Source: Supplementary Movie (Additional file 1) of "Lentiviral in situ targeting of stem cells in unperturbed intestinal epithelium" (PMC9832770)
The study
The authors test a way of delivering lentivirus to the endoderm of mouse embryos in utero at embryonic day 8.0 (E8.0), aiming to reach the future intestinal epithelium. At this stage the endoderm lies on the outside of the embryo, enclosed by Reichert's membrane.

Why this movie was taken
It documents the injection step. It is a single greyscale ultrasound view (Vevo 2100, 40 MHz; no fluorescence) of an exposed uterine horn in an anaesthetised pregnant mouse. The needle enters from the left; the embryo is in centre frame, attached to the uterine horn; a silicone support is on the right. The needle has already pierced the embryo at the start, with its tip in the small yolk sac cavity. Concentrated lentivirus is dispensed in 69 nl doses. The depth scale on the right is in mm (1 to 10). The green trace and readings below belong to the instrument display and are not discussed in the paper. The frame counter runs from 1 to 100; related stills are described as a 4-s time-lapse, but no elapsed-time clock is printed.

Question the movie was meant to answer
What, if anything, changes at the needle tip and in the surrounding cavity during the injection?

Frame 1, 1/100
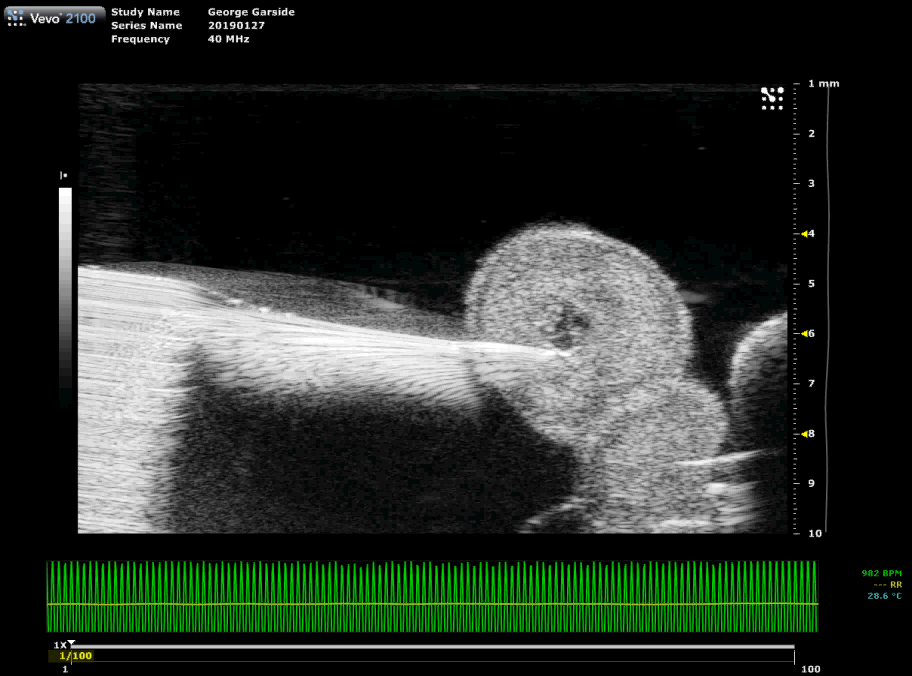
At E8.0 the mouse embryo is still turned inside out, with its endoderm on the outer surface, facing the yolk sac cavity; parietal endoderm and Reichert's membrane enclose that fluid from the maternal side. The outer endoderm will later fold inward to form the gut tube, so virus released into this cavity should bathe future intestinal epithelium directly. The experiment probes whether a dose can be placed there. Transduction and transgene expression take far longer than this clip and give no ultrasound signal, so only delivery can be judged.

The conceptus is embedded in a rounded swelling about 4.5 mm across, still joined to the uterine horn beneath. From known anatomy, most of its evenly echoing bulk is maternal decidua and uterine wall. The embryo lies in the small, irregular, echo-poor space near its centre, about 0.8 to 1 mm across. Its dark pockets need not all be yolk sac cavity: at E7.5, ultrasound at this frequency also shows the amniotic and exocoelomic cavities inside the embryonic membranes (PMC1436015). The bright echoes between them probably come from the embryo and those membranes, which cannot be told apart here. The needle has crossed the maternal tissue, and its bright tip lies at the space's lower edge, directly beneath a rounded, evenly grey pocket that is the best candidate for the injected cavity. No plume is evident, so this serves as the baseline. In E7.5 embryos, 69 nl or more visibly distended the amniotic cavity (PMC1436015), so a full dose here could enlarge the space or stir its contents.

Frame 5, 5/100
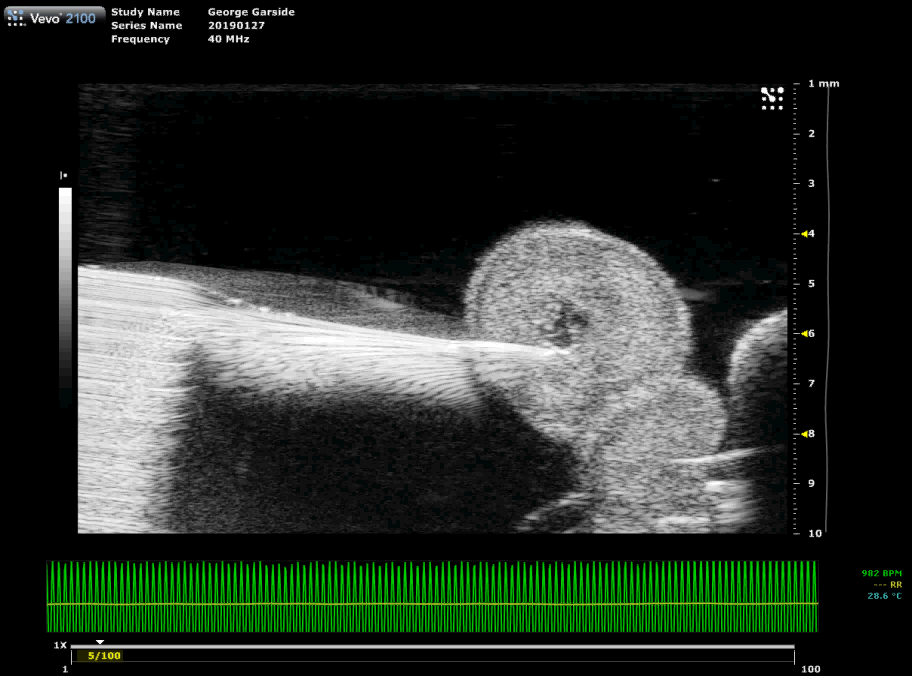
The conceptus holds still around the needle for most of this interval and then, in the last frame, begins to be lifted. The decidua, the cavity, the uterine horn and the silicone support all rise together by about 0.02 to 0.05 mm while the needle shaft hardly moves. Because the support moves too, the lift comes from outside the conceptus, probably from the mother, and not from fluid leaving the tip. The embryo's echo-poor space keeps its small, irregular outline and its internal echoes, and the needle tip stays at its lower edge. No stream or cloud of echoes leaves the tip, and the decidua is not pushed outward.

The cavity has not collapsed either, so the puncture is probably not venting much fluid; the decidual tissue may be gripping the needle closely enough to limit leakage. Most likely no dose has been released so far. A very small release, or one spreading outside this thin imaging plane, could still be missed, because virus suspension without bubbles gives little echo of its own. Delivery to the endoderm therefore remains undemonstrated.

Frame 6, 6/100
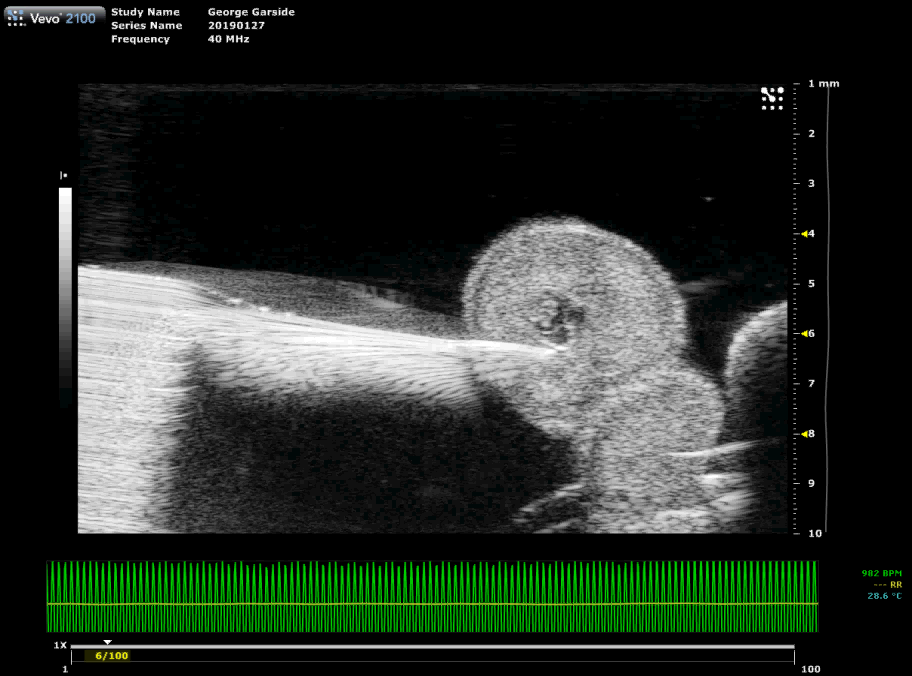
The conceptus has been carried passively by about 0.1 to 0.2 mm, upward and slightly toward the needle, and shows no convincing response to a dose. The uterine horn beneath it and the silicone support move the same way while the needle stays almost fixed. A push from fluid leaving the tip would not lift the support, so the motion probably comes from the mother, most likely a breath, although handling of the preparation is also possible.

The yolk sac cavity rides along with the decidua, and the needle tip remains at its lower edge. The fluid pockets and the echoes from the embryo or its membranes look somewhat crisper, but the tissue has slid through a thin imaging plane, so this does not establish that the cavity has filled. No echogenic plume appears. Such movement matters for delivery, because even a tenth of a millimetre is appreciable in a cavity this small and could shift the tip relative to the endoderm.

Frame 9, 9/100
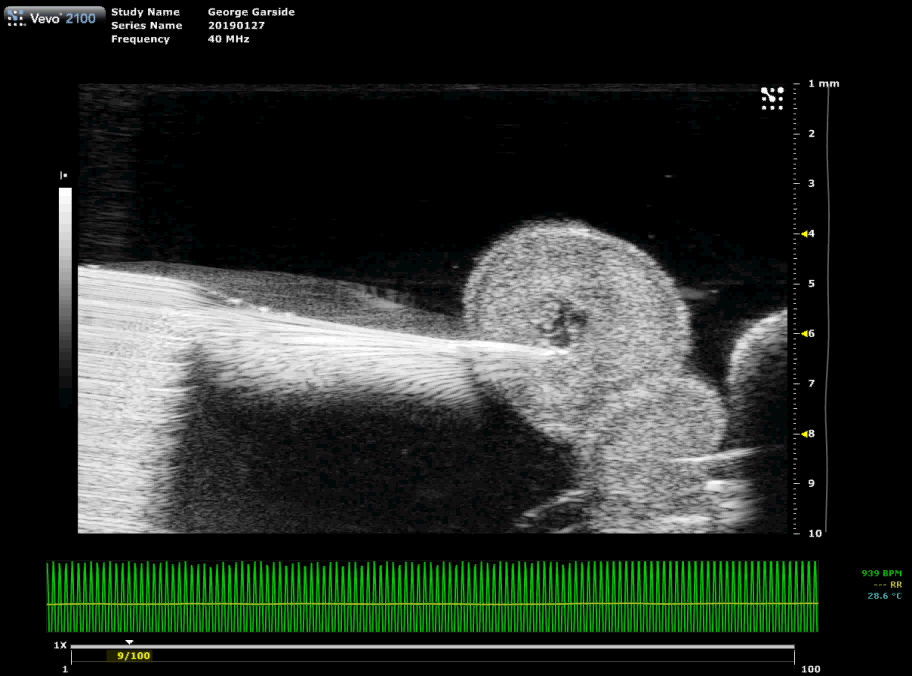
The conceptus has passed the top of its small excursion and settled most of the way back, which strengthens the reading of a maternal breath. It rises slightly further at first, reaching about 0.15 to 0.24 mm above rest one frame later, then drops by roughly 0.1 to 0.18 mm and moves a little away from the needle. The uterine horn and silicone support reverse along with it. Fluid injected into the cavity would be expected to push the surrounding decidua outward, rather than carry conceptus and support up and back together. If the clip lasts about 4 s, a rise and fall over these few frames would also suit the brief chest movement of an anaesthetised mouse.

At the peak, a short bright echo at the needle's end rises with the tissue and separates from the nearly stationary shaft, and the grey pocket above it briefly shrinks in view; both return as the tissue falls. The short echo therefore probably belongs to the cavity floor, and the pocket's appearance depends on where the imaging plane cuts it. The compliant decidua has apparently absorbed the movement without visible tearing or loss of the cavity. No plume or lasting enlargement appears, so there is still no evidence that virus has been released.

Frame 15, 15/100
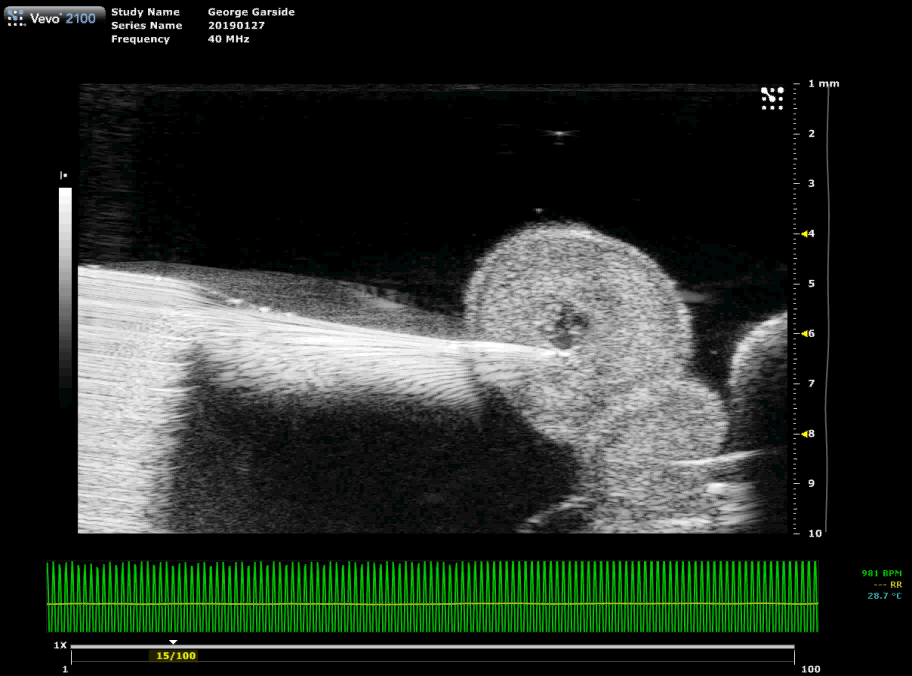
The conceptus has finished settling and now lies almost still around the needle, as expected in the pause after a maternal breath. It sinks only a few hundredths of a millimetre more, mostly early on. Its outer contour does not expand, so the decidua shows no sign of being pushed outward by a dose.

The embryo's echo-poor space stays open at about 0.9 by 0.8 mm. The fluid pocket just above the needle tip is again rounded and evenly grey, much as it was before the lift, so the tissue has probably returned to nearly the same imaging slice and nothing here calls for a release. The pocket is slightly lighter and smoother than the darker clefts beside the embryo, which may mean that it is a separate compartment or simply lies partly out of the plane. No jet leaves the tip.

A 69 nl dose equals a sphere about 0.5 mm wide, so a full dose retained here should probably be noticeable. Endoderm exposure remains undemonstrated.

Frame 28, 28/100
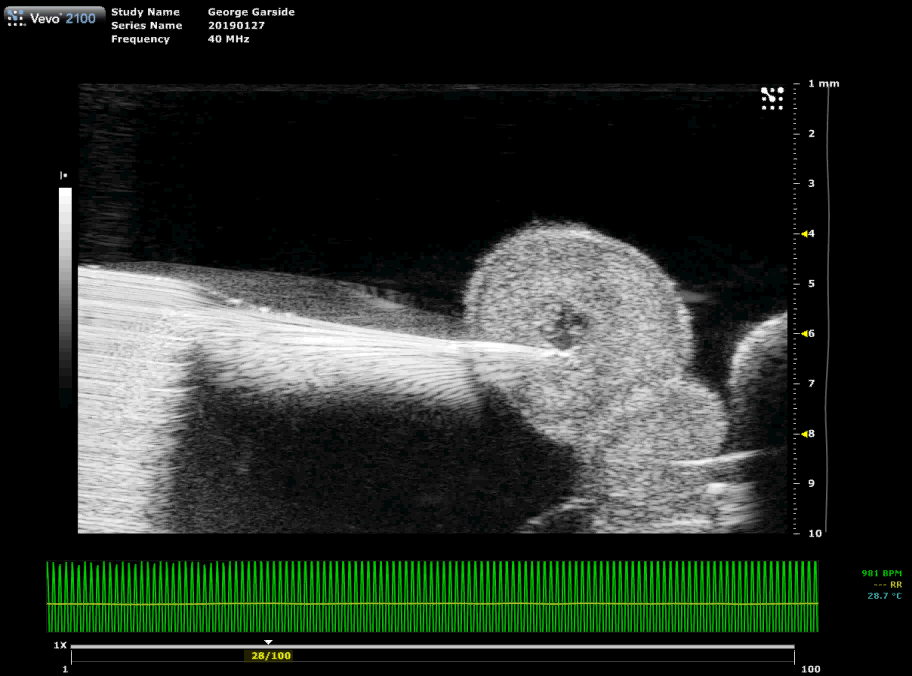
The conceptus stays at rest around the needle, with no visible response to a dose. Its outer contour, the uterine horn and the silicone support all hold position, so the decidua is not being pushed outward, and no second breath-like lift occurs. If the clip lasts about 4 s, this stillness covers roughly half a second, which would fit the long pauses between breaths under anaesthesia.

The embryo's echo-poor space keeps its size and its internal echoes, with the needle tip still at its lower edge. The pocket above the tip keeps its brightness and outline throughout, so at rest it is a stable reference against which a release could be recognised. A brief echo just outside the top of the conceptus lies away from the needle's entry and is probably a drifting particle, not leaking virus. The stable cavity also argues against substantial fluid loss along the needle, but endoderm exposure remains undemonstrated.

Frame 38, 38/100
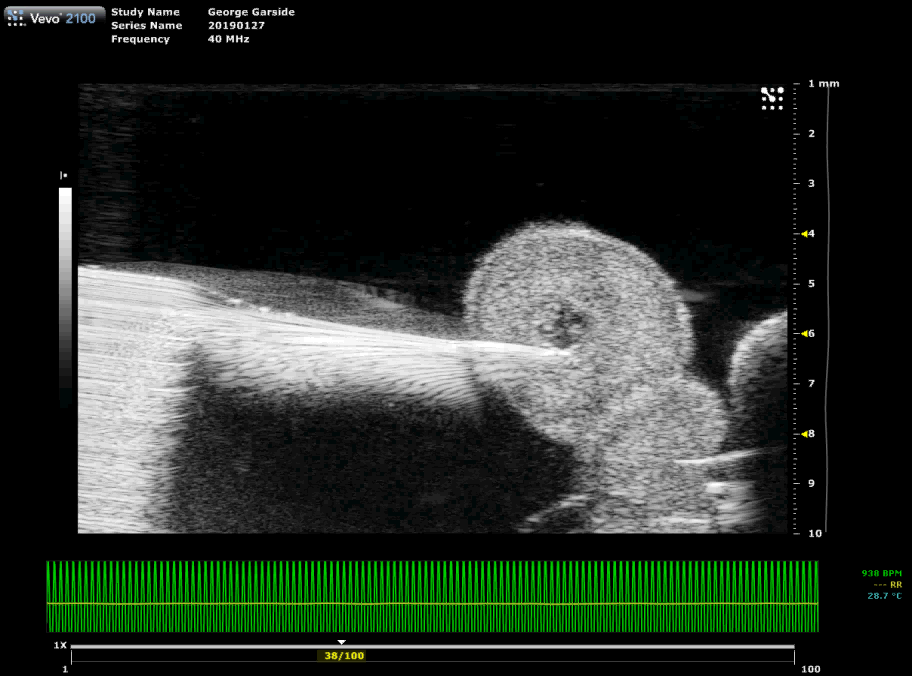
The conceptus stays at rest around the needle for nearly the whole interval, and the yolk sac cavity shows no sustained response to a dose. The outer contour of the decidua does not expand, the fluid pocket above the needle tip neither grows nor collapses, and no jet or cloud of echoes leaves the tip.

Only at the very end do the echoes inside the cavity look brighter and more separate, especially on the side the needle enters from. Injected fluid could be starting to nudge the embryo or its membranes, but the cavity has not visibly enlarged. The echoes also sharpened during the earlier lift, and the tissue below the horn and the edge of the support now seem to shift very slightly. A new breath beginning to slide the embryo through the imaging plane is therefore at least as likely. If the change persists or spreads once the tissue is still again, delivery would become more plausible; exposure of the endoderm remains undemonstrated.

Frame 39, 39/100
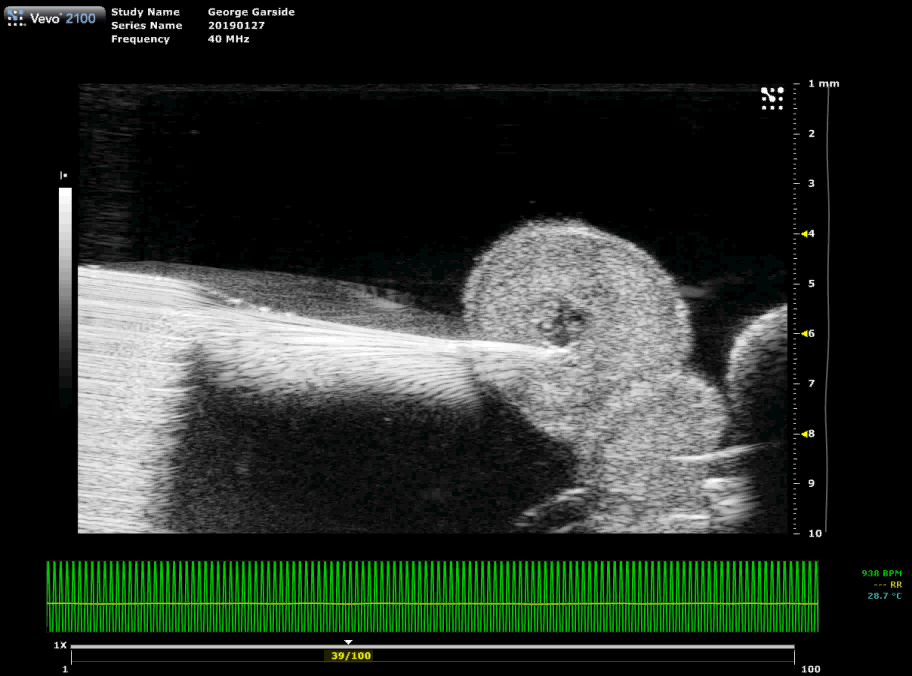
The mother appears to be taking a second breath, which carries the conceptus passively again and favours the breathing explanation for the sharper echoes seen one frame earlier. The silicone support rises by roughly 0.1 mm and the tissue below the horn shifts up and toward the needle, while the conceptus moves less, by about 0.05 to 0.07 mm. The horn trails the support to a similar degree, so soft tissue following late explains the lag at least as well as restraint by the needle. The lift began 33 frames after the first, or some 1.3 s if the clip lasts 4 s. That is about 45 breaths per minute, slower than the 75 to 97 reported for isoflurane-anaesthetised mice (PMC4858227) but possible under deeper anaesthesia.

Inside the echo-poor space, the embryo or its membranes now give crisp echoes, including a small ring-like one on the needle's side, separated by darker fluid. This resembles the sharpening during the first lift, so tissue sliding through the imaging plane probably explains it. The space has not clearly enlarged and no plume leaves the tip, so virus delivery remains undemonstrated.

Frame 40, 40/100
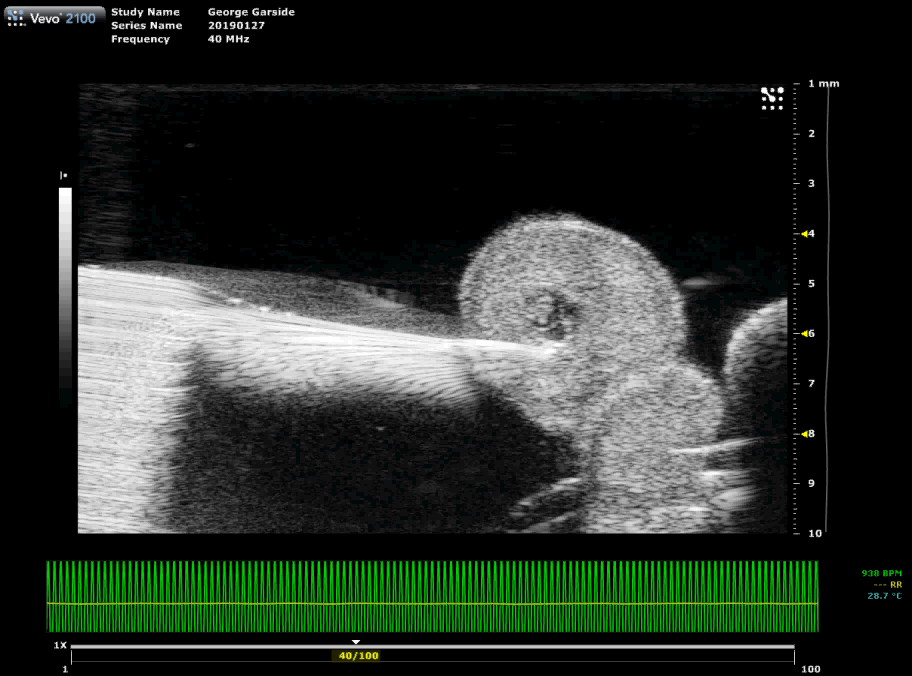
The second maternal breath reaches its peak, and the conceptus catches up with its surroundings. The decidua rises by about 0.11 to 0.17 mm and shifts nearly 0.1 mm toward the needle, while the silicone support rises about 0.12 mm and the horn about 0.17 mm. Over the whole lift the cavity and the top of the conceptus have risen about 0.18 mm, and its far side and the horn about 0.27 mm, so the conceptus tilts slightly; the needle may be holding back the side it enters, although attachment to the horn could also cause this. Lift of the support again identifies motion from outside rather than pressure from a dose.

The embryo or its membranes ride along, but their echoes regroup: the small ring loses definition, and the dark pocket on the far side narrows while another remains just above the needle. More dark area shows between the echoes, as it did at the first peak, so a changing slice through the tissue is more likely than filling. The short bright echo at the needle's end rises off the nearly stationary shaft, as in the first lift, making the end look brighter and blunter; a little released fluid cannot be excluded. No cloud spreads into the cavity, so delivery to the endoderm remains undemonstrated.

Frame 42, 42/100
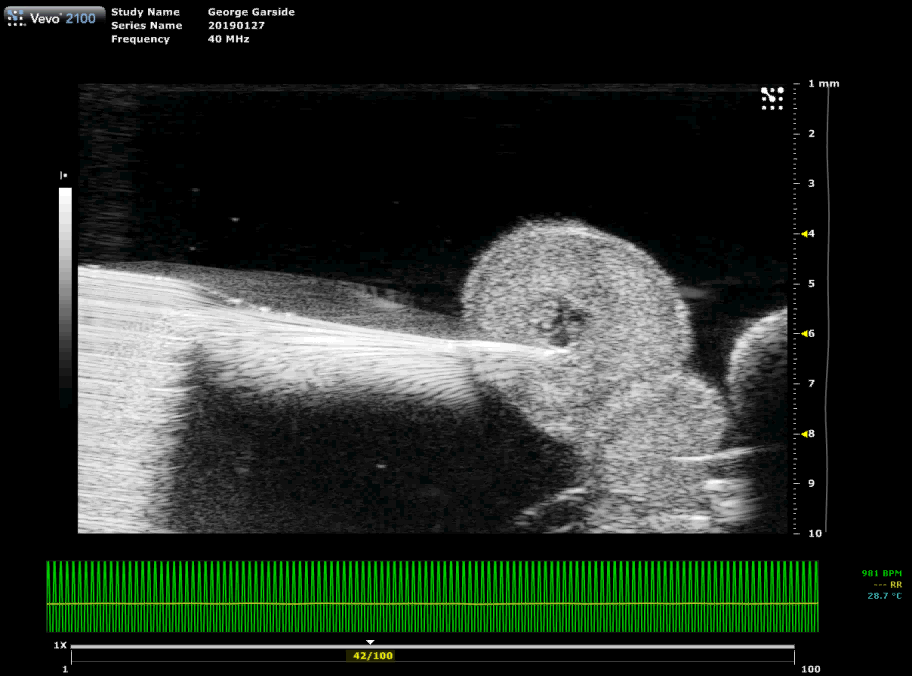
The second breath is ending, and the conceptus sinks back passively around an almost stationary needle. The decidua drops by roughly 0.13 to 0.18 mm, and the cavity by about 0.11 mm, moving somewhat less than that away from the needle, with most of the fall in the latter part of the interval. The silicone support and uterine horn fall by a similar 0.16 to 0.18 mm. The tissue nearest the needle thus moves least on the way down as well as up, which the needle or the attachment to the horn could cause. A rise and fall within a few frames matches the first excursion, which strengthens the reading of maternal breathing.

The short bright echo rejoins the shaft, so the needle tip loses its blunt end and looks thin and pointed again. This weakens the possibility of released fluid and favours an interface that travels with the tissue. The small ring of embryo or membrane echoes becomes clearer, and the dark pocket above the tip and its far-side extension look more open. Because this coincides with tissue sliding through the imaging plane, and the decidua does not bulge, it does not establish filling. Virus delivery to the endoderm remains undemonstrated.

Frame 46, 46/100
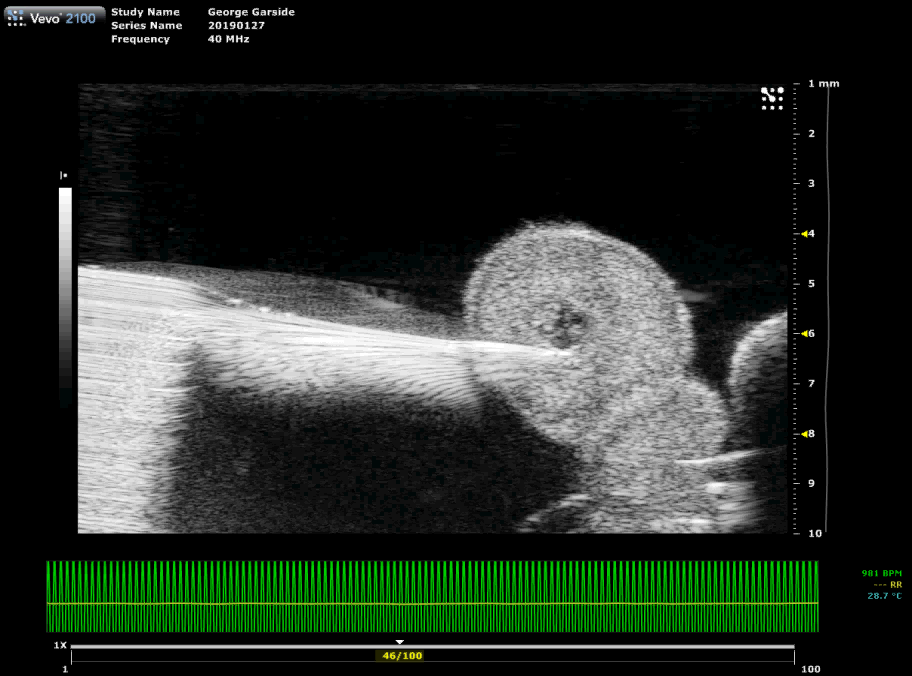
The conceptus finishes its passive return after the second maternal breath and comes to rest around the needle, with no visible response to a dose. The decidua sinks a further 0.05 to 0.1 mm and moves slightly away from the needle, mostly early in the interval, while the horn and silicone support settle with it. This slowing descent repeats the end of the first excursion.

As the tissue settles, the echoes from the embryo or its membranes soften. The small ring on the needle's side loses its clear rim, and the fluid around it looks less open, although the pockets above the tip and on the far side remain. An earlier note proposed that a change persisting at rest would make delivery more plausible; this one is fading instead, which favours a temporary shift through the imaging plane. The cavity has neither enlarged nor collapsed, and no plume leaves the tip, so exposure of the endoderm to virus remains undemonstrated.

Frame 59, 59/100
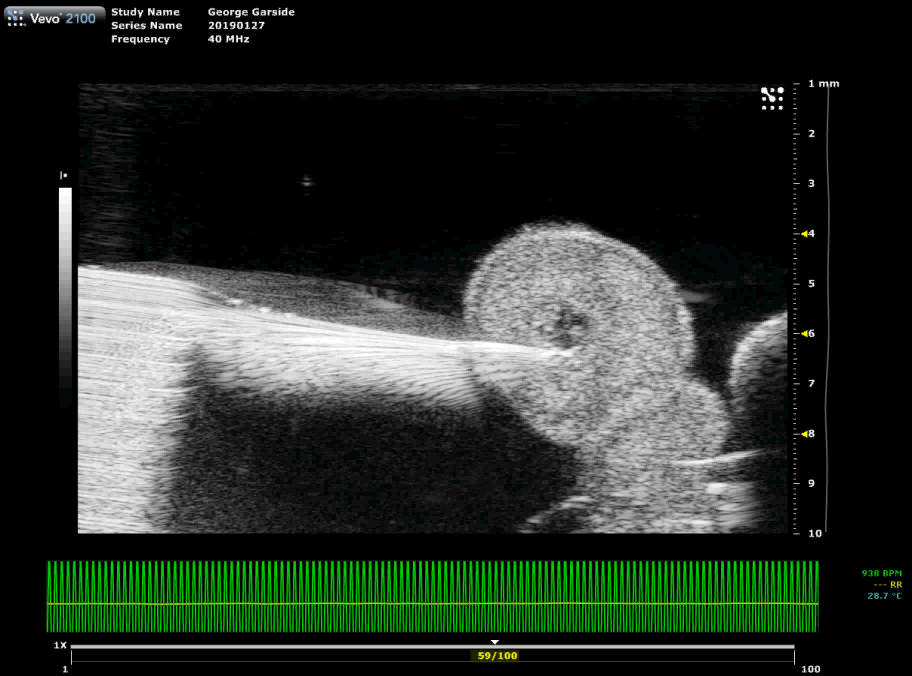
The conceptus rests around the needle after the second maternal breath, and at the end of this pause the fluid pocket at the needle tip changes for the first time without a lift. For most of the interval the pocket is again rounded and evenly grey, as it was after the first breath. In the last three frames its needle side, directly above the end of the shaft, fills with echoes and loses its sharp border. This patch had kept nearly the same brightness through both earlier rests; it now brightens about two thirds of the way to the level of the surrounding tissue.

This is the best candidate so far for a release: it starts abruptly, sits where fluid would emerge, and comes about halfway between breaths, with no matching jump in the decidual speckle. Fluid stirring the pocket or pushing a membrane into view could produce it. It is not proof, because the pocket shrinks in view instead of swelling, no jet is seen, and the outer contour of the conceptus does not expand. The needle and conceptus also start a barely measurable downward creep, of a few thousandths of a millimetre, at about the same frame, so a nudge of the needle or a small slide through the imaging plane could bring tissue into the pocket. Endoderm exposure to virus remains undemonstrated, but a lasting change here would matter.

